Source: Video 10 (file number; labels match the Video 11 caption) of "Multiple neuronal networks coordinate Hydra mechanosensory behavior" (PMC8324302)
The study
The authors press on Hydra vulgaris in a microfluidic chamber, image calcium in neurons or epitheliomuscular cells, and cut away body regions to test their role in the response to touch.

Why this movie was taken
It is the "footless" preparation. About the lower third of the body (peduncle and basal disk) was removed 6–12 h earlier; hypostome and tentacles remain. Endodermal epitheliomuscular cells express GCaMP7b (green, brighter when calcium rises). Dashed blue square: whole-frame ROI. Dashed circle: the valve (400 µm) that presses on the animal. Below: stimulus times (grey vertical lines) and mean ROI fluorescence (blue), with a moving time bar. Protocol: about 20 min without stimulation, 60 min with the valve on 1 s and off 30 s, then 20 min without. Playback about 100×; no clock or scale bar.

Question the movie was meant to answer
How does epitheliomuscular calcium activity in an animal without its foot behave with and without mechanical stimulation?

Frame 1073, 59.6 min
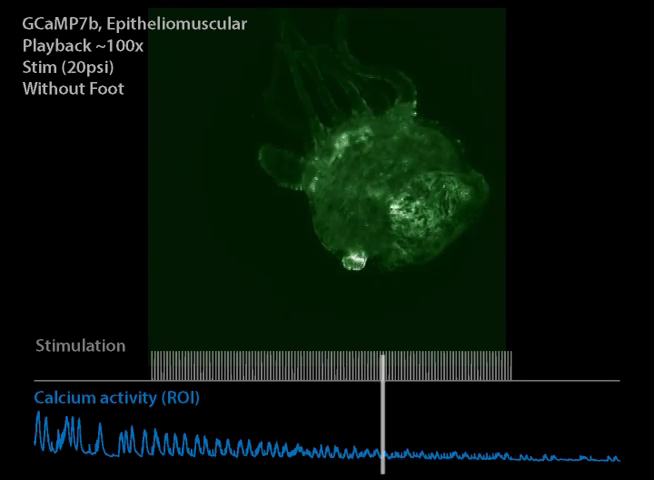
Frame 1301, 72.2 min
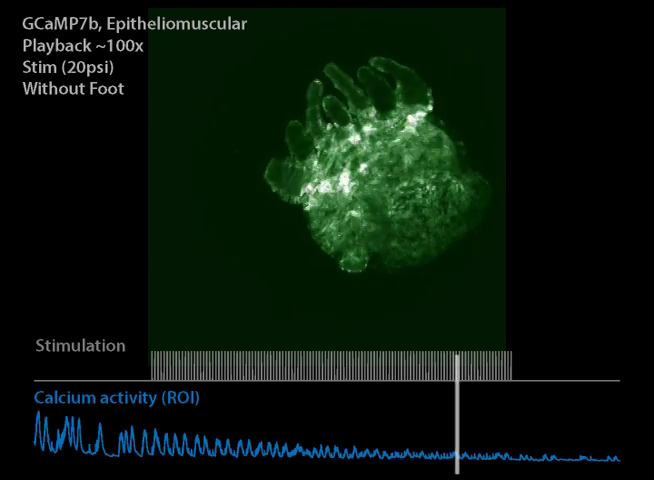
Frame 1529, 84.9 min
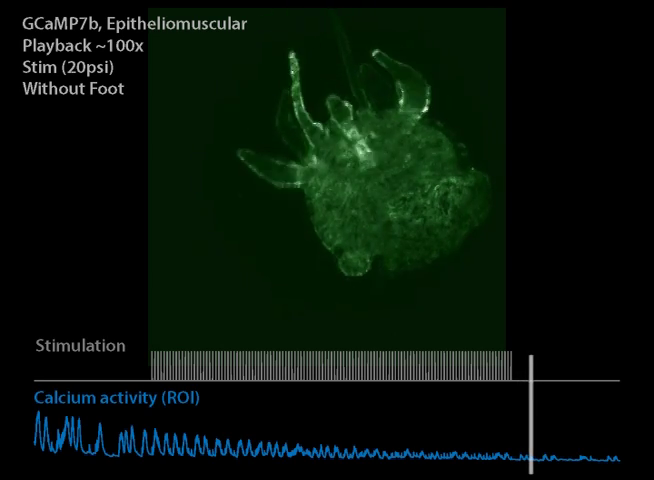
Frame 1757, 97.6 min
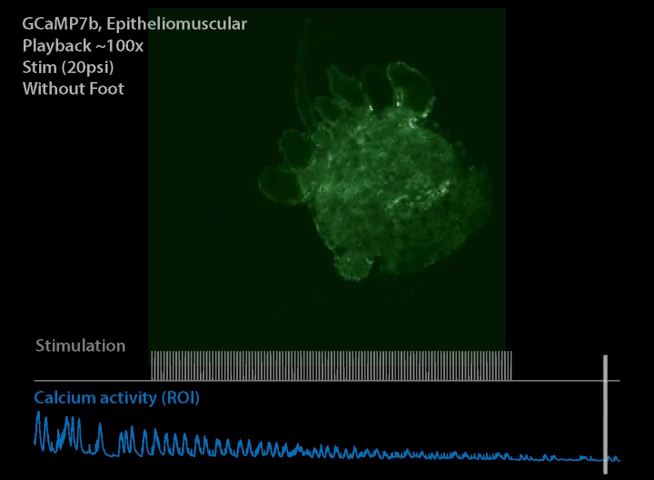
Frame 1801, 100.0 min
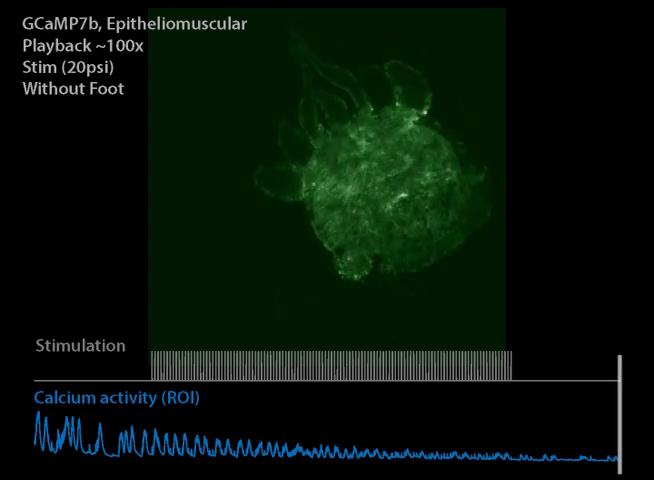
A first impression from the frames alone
A calcium-bright spot becomes a protruding knob, then hollows into a dim rim while staying attached. Seen: a bright spot on the aboral margin at about 47.6 min protrudes by 49.6. It is compact and very bright at 51-54 min, ring-like by 57-60, and larger, dimmer and rim-only from about 72 to 100 min. It does not pulse with the column bursts. The same margin shows bright patches earlier (about 12, 17 and 46.9 min), so a weak site may have existed before the knob. Inference: endoderm herniates or is extruded through the body wall, starts calcium-loaded and poorly coupled, then inflates, seals or dies. The summary says a pressed intact animal also extrudes a mass and unpressed ones show nothing comparable, which makes pressure damage worth testing. Wound failure near the amputation and local growth are alternatives.

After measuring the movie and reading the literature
A glowing bulge on a cut, confined Hydra
In one Hydra missing its foot, a small lump of glowing inner tissue pushed out beside the wound within about a minute, stayed calcium-bright for about four minutes, then faded while creeping outward; what caused it, including whether pressing did, was not tested.

One knob in one animal is real; its cause is untested. No dead-cell dye, ectodermal label or replicate footless pair was available, and frames 13 s apart cannot be aligned to single presses.

Beside the cut end of this footless Hydra, a bright streak in the margin dims at about 48 min, and tissue then pushes outward at 49.3 min, becoming a compact mass by 50 min. Tip tracking shows a step of about 7 pixels, then slow advance to the end. The core rises from 87 to about 229 grey levels, stays above 200 for about four minutes and falls to 54 by 90 min, while the rim changes little. The first reader's 'hollowing' is mostly the centre fading; late frames show a granular lobe with a bright rim. Summed signal falls about threefold while area grows slightly, so inflation alone does not explain the dimming.

The knob does not follow the body's bursts: core correlation with the oral column is 0.02, -0.05 and 0.19, against 0.77 or more in the nearby flank and 0.51-0.59 in the weaker patch beside it over the same period. Calcium overload, uncoupling and cell death are inferences from this.

On cause, the evidence is mixed. The matched footless comparison favours pressing: a knob in 1 of 1 pressed and 0 of 1 unpressed. Against it, advance continues unchanged after pressing ends near 81 min, a pressed body column has none, and 1 unpressed body column develops four lasting bright caps, though these are not shown to be herniations. The full sequence repeats in 0 of 5 other movies; the pressed intact animal's mass begins from a lobe present before pressing. The knob appears just after a burst peak, but the tip moves inward with later bursts (r about -0.3), so a contraction-driven push is not supported either.

The source paper supplies the ordinary context. Methods say this line dissociates after about 30 min in the chamber and that resected animals were hard to film for 100 min without cell dissociation. Its still images show unremarked aboral lobes. Figure 3 supplements 4 and 5 were not opened. Contraction-linked rupture in regenerating Hydra fragments is published (PMC11925399) but differs in form.

I judge local failure of a fragile, wounded, confined body wall most likely (about 60%): a new case of known preparation damage, with its calcium time course as the only addition.

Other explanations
1. Valve pressing is the direct cause (about 18%). For: onset during pressing; footless comparison 1 of 1 pressed, 0 of 1 unpressed. Against: about 29 min after the first press, outside the marked valve; advance unchanged after presses end; pressed body column has no knob; bright caps, if they are the same thing, arise in 1 unpressed animal. Not excluded. 
2. Healed wound lip or fold everting passively (about 15%). For: beside the cut; still images of footless, headless and whole animals show small aboral lobes, pressing status of those images not stated. Against: about a minute to appear, with lasting calcium and no pulsing. 
3. Growth or regenerating foot/bud (about 2%): too fast, and signal decays. 
4. External particle (about 2%): it emerges from a bright streak in the margin and stays attached. 
5. Focus shift, splice or video artefact (about 2%): neighbouring flank keeps bursting across onset. 
Photobleaching probably adds to the dimming, but sampled flank values stay at about 61-76 outside bursts after 54 min while the core falls fourfold.

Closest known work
Nearest opened: PMC8324302 (source, passages read): same preparation; reports cell dissociation of this line in chambers and pictures small aboral lobes. Left as new: the time course of one protrusion and its lack of burst-following. 
PMC11925399 (passages read): actomyosin contractions focus strain and cause tissue rupture in regenerating Hydra fragments; similar theme of mechanical failure, but spheroids, fibre foci and holes through both layers, not a lasting bulge. My tip measure gives no support for the same contraction mechanism here. 
Abstracts only: PMC8049744 (widespread apoptosis at both amputation wounds), PMC11740953 (compression gives extra heads), PMC8664257 (osmotic inflation cycles).

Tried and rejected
Chord-area measure: 200-300 px before the knob from body curvature, so replaced by tip, width and core/rim tracking. Fixed-box knob correlation (0.35, 0.33, -0.31, 0.10) rejected: box mostly background before the knob, and the knob moves in contractions. Automatic valve centre failed because the label was included; valve distance is by eye from a check. Press alignment not possible: lines about 3 px apart, frames 13 s apart. Pressed intact animal rejected as a clean replicate: lobe present at 20 min, rounds up at about 30 min, bright at its base about 43 min, then crumbles. Contraction-driven push weakened by negative tip correlation.

